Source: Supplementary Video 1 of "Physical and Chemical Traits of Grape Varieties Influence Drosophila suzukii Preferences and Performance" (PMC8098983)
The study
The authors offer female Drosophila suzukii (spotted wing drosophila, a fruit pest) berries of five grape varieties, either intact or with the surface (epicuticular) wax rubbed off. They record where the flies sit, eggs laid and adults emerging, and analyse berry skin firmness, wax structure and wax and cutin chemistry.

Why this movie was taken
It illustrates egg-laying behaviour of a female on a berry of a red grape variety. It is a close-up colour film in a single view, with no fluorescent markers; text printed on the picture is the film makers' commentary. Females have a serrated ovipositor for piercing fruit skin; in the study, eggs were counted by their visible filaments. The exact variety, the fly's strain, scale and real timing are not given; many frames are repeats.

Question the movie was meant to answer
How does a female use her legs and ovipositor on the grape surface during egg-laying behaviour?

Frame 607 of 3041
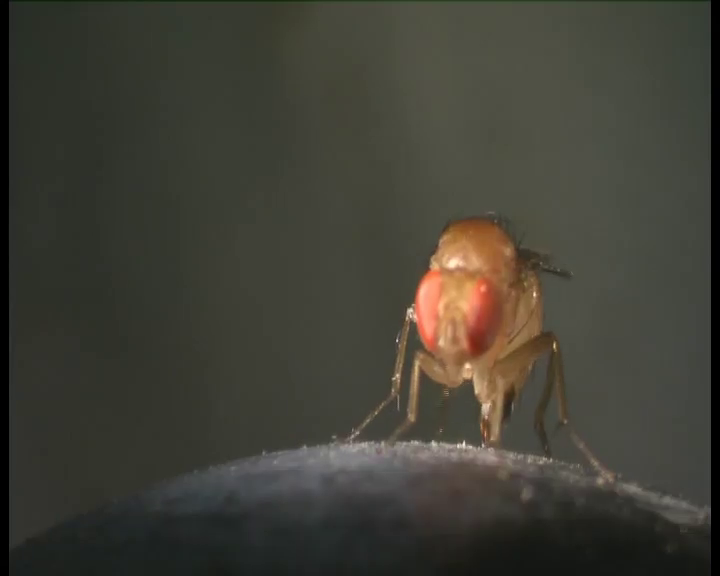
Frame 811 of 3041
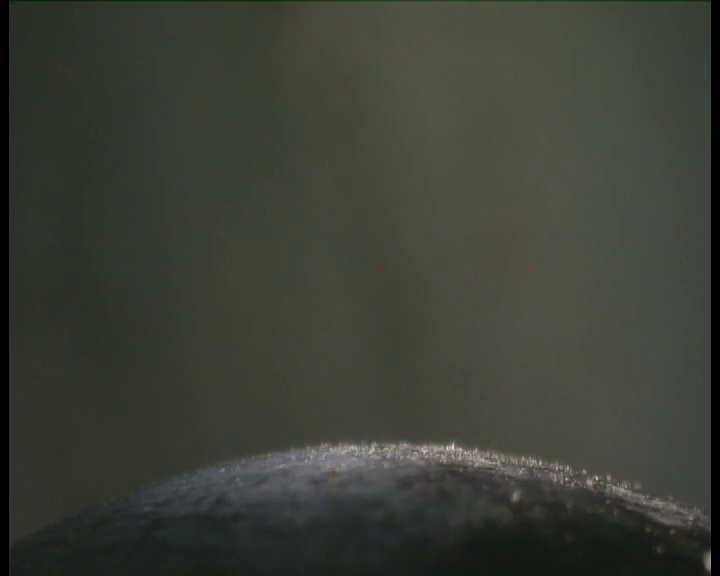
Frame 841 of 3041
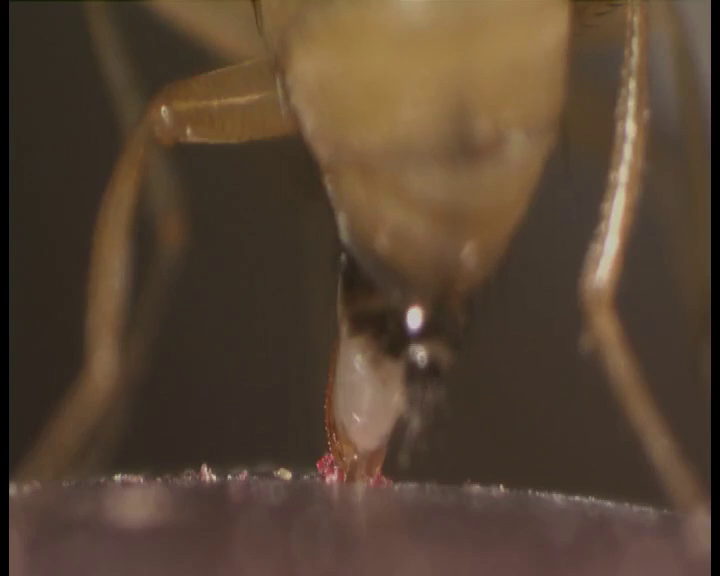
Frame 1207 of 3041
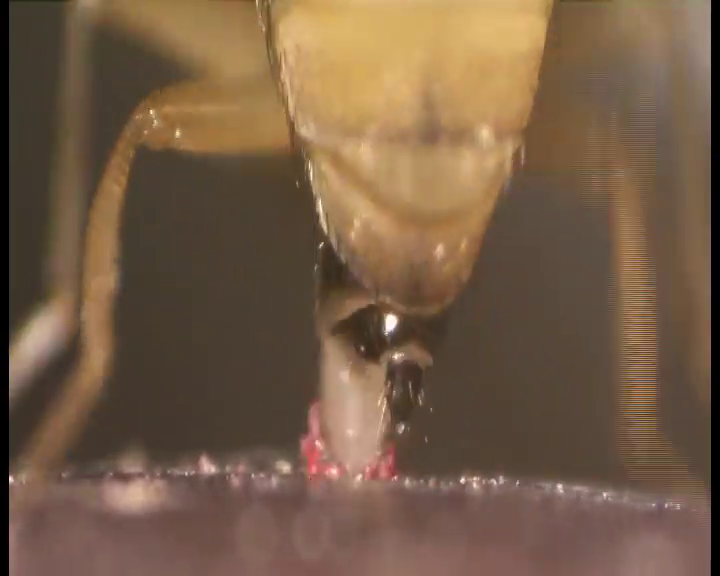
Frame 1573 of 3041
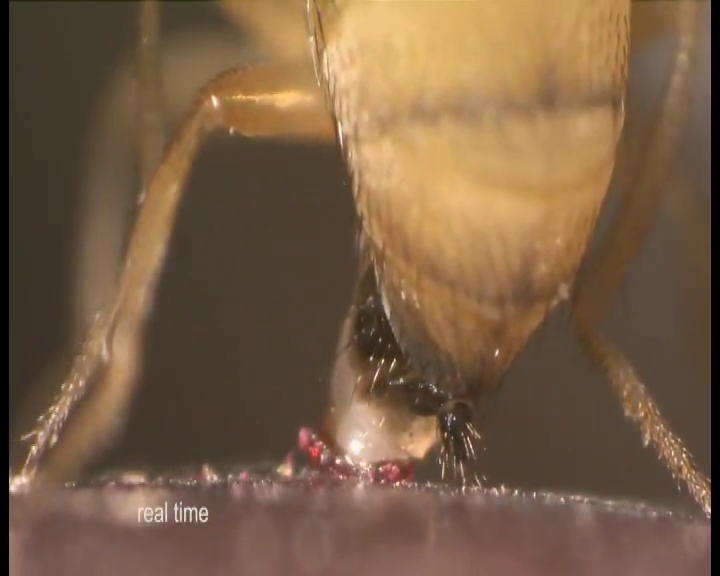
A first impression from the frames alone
Female drills by twisting her abdomen back and forth around anchored valves. Frames: the dark anal plates cross repeatedly from one side of the fixed entry point to the other (841, 973, 1139, 1222, 1471), while red debris builds into a collar. Inference: the toothed valves work as a reversing saw or reamer, perhaps cutting cuticle with less push than a straight stab. The background mentions teeth and piercing but not rotation. Whether the valves themselves rotate in the hole or only flex at the base cannot be seen.

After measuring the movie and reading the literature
Fruit fly twists her egg-layer into grape
In one filmed egg-laying, a spotted wing drosophila forcing her toothed egg-laying blade into a grape kept swivelling her rear end left and right around the puncture, and the visible part of the blade seemed to turn too; whether this helps her cut the skin is untested.

The test that would decide the mechanism could not be run. Depth gained per reversal cannot be separated from depth gained per straight push, because the film is speeded up 40-fold while the blade goes in. The only available coupling test did not reach significance (r=0.51, p=0.12; an earlier version gave r=0.05). What follows concerns one bout of one fly.

A female spotted wing drosophila has to drive two thin, toothed valves through tough grape skin before she can lay. In the rear view her abdomen tip swings left and right around the puncture, about three irregular cycles in 204 file frames of one continuous shot. Side changes continue in 56 of 71 sampled intervals of the accelerated section, where no rate can be read. Over the bout the abdomen edge moves towards the skin (y about 259 to 328, later 380 px) and a red collar of debris builds up by eye. Once the valves are seated, swinging stops: no side changes, spread 4 px against 28 px in the earlier unaccelerated shot.

The first reader could not say whether the valves turn or only their base flexes. In nine enlarged frames the tooth row was clear on an outline in six, always on the side opposite the anal plates: left in 841, 847, 895 and 901, right in 979 and 985. That is only three swing episodes, one of them to the left, and other frames at similar positions show no clear row. The exposed blade probably turns; the buried tip is unseen.

Slipping feet, the authors' theme, are a weaker explanation, since the one well-seen foot looks planted in 16 of 16 frames. Registration could not confirm that, and legs do move in the accelerated section.

Whether twisting cuts is untested. All seven depth peaks fall within a side-to-side transit, but no net depth is gained in that shot, and freeing a jammed blade would look the same. Debris could be skin, pulp or wax. Other shots show no swivel, from poorer views.

The paper cites the film for slipping tarsi and slow laying; I found no rotation in the passages read or in Figures 1 and 3, a blunt pin pressed straight down. Figures 2 and 4-6 were judged by caption only. The nearest opened paper, an ethogram of this species on strawberry, lists abdomen bending and convulsive egg pushing but no axial twist. Two key D. suzukii papers were unavailable, so novelty is provisional. High-speed rear or end-on film through thin skin on a force and torque sensor would settle it.

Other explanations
A) Valves stay fixed, abdomen flexes on a soft base. Against: tooth row changes outline side (6 of 6 clear frames, but one left-swing episode only). For: row not resolved in other frames at similar positions; tip hidden. About 20%.
B) Passive swing from slipping feet, the authors' theme. For: legs flail in other shots and move in the 40x section; leg registration was not stable. Against: right tarsus planted by eye in 16 of 16 frames. About 15% as main cause.
C) Straight pushes gain the depth; twisting only frees or repositions a jammed blade. For: no net depth gain in the unaccelerated shot; coupling not significant (p=0.12; r=0.05 in the first version). Against: 7 of 7 depth peaks in a transit. About 40%, unresolved.
D) Editing, aliasing or viewpoint artefact. Against: smooth successive positions in one shot. Under 3% for the motion itself; a rate from the 40x section would be an artefact.
E) Probing of the fruit. Not excluded, about 10%.
These rivals overlap and do not sum to one.

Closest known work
Nearest opened: PMC6549446 (opened in part), 100 frames/s ethogram of D. suzukii, D. biarmipes and D. melanogaster, 8 females each, on ripe strawberry. Same: ovipositor contact with abdomen bending, egg pushing with convulsive ovipositor movements, whole-fly horizontal rotation ('positioning'). Different: no twisting about the ovipositor axis among its 11 microbehaviours; soft fruit. Left as new: alternating swivel during penetration of resistant skin that ends at seating, seen in one bout.
PMC12446877 (keyword passages): bristle number goes with punctures in blueberry, saw-tooth analogy; no movement in passages returned.
PMC9500074 (keyword passages): piercing serrated ovipositor; no kinematics in passages returned.
PMC6584362 (keyword passages): ovipositor length development; no use of it described in passages returned.
PMC4121201 (keyword passages): barbed bee stinger rotates one way, passively, when pressed in; not active or alternating, not a fly.
PMC7558545 (abstract only): wasp-inspired toothed reciprocating drill, axial sliding. PMC10408236 (abstract only): wasp ovipositor bending and rotation.
Not available: PMC3953845 and PMC5364372, both directly on D. suzukii and able to overturn the novelty call.

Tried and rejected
Anal-plate tracking by highlight or darkness failed when exposure changed at 1051; abdomen-edge tracking replaced it, good in 7 of 8 overlays (1441 jumped to a leg; y>375 excluded from 40x statistics). Red area as debris measure: rejected (exposure, occlusion). Skin-edge displacement as a pushing proxy: rejected (jumps up to 47 px). Foot position by registration: rejected as contaminated by the leaning leg. Speed-depth coupling: r=0.05, then r=0.51, p=0.12 with a one-step speed; not claimed. Swing rate in the 40x section: aliased, not reported. Cut surface and failed attempts as no-twist controls: weak, because of viewpoint. Search for Tephritidae drilling: nothing relevant.

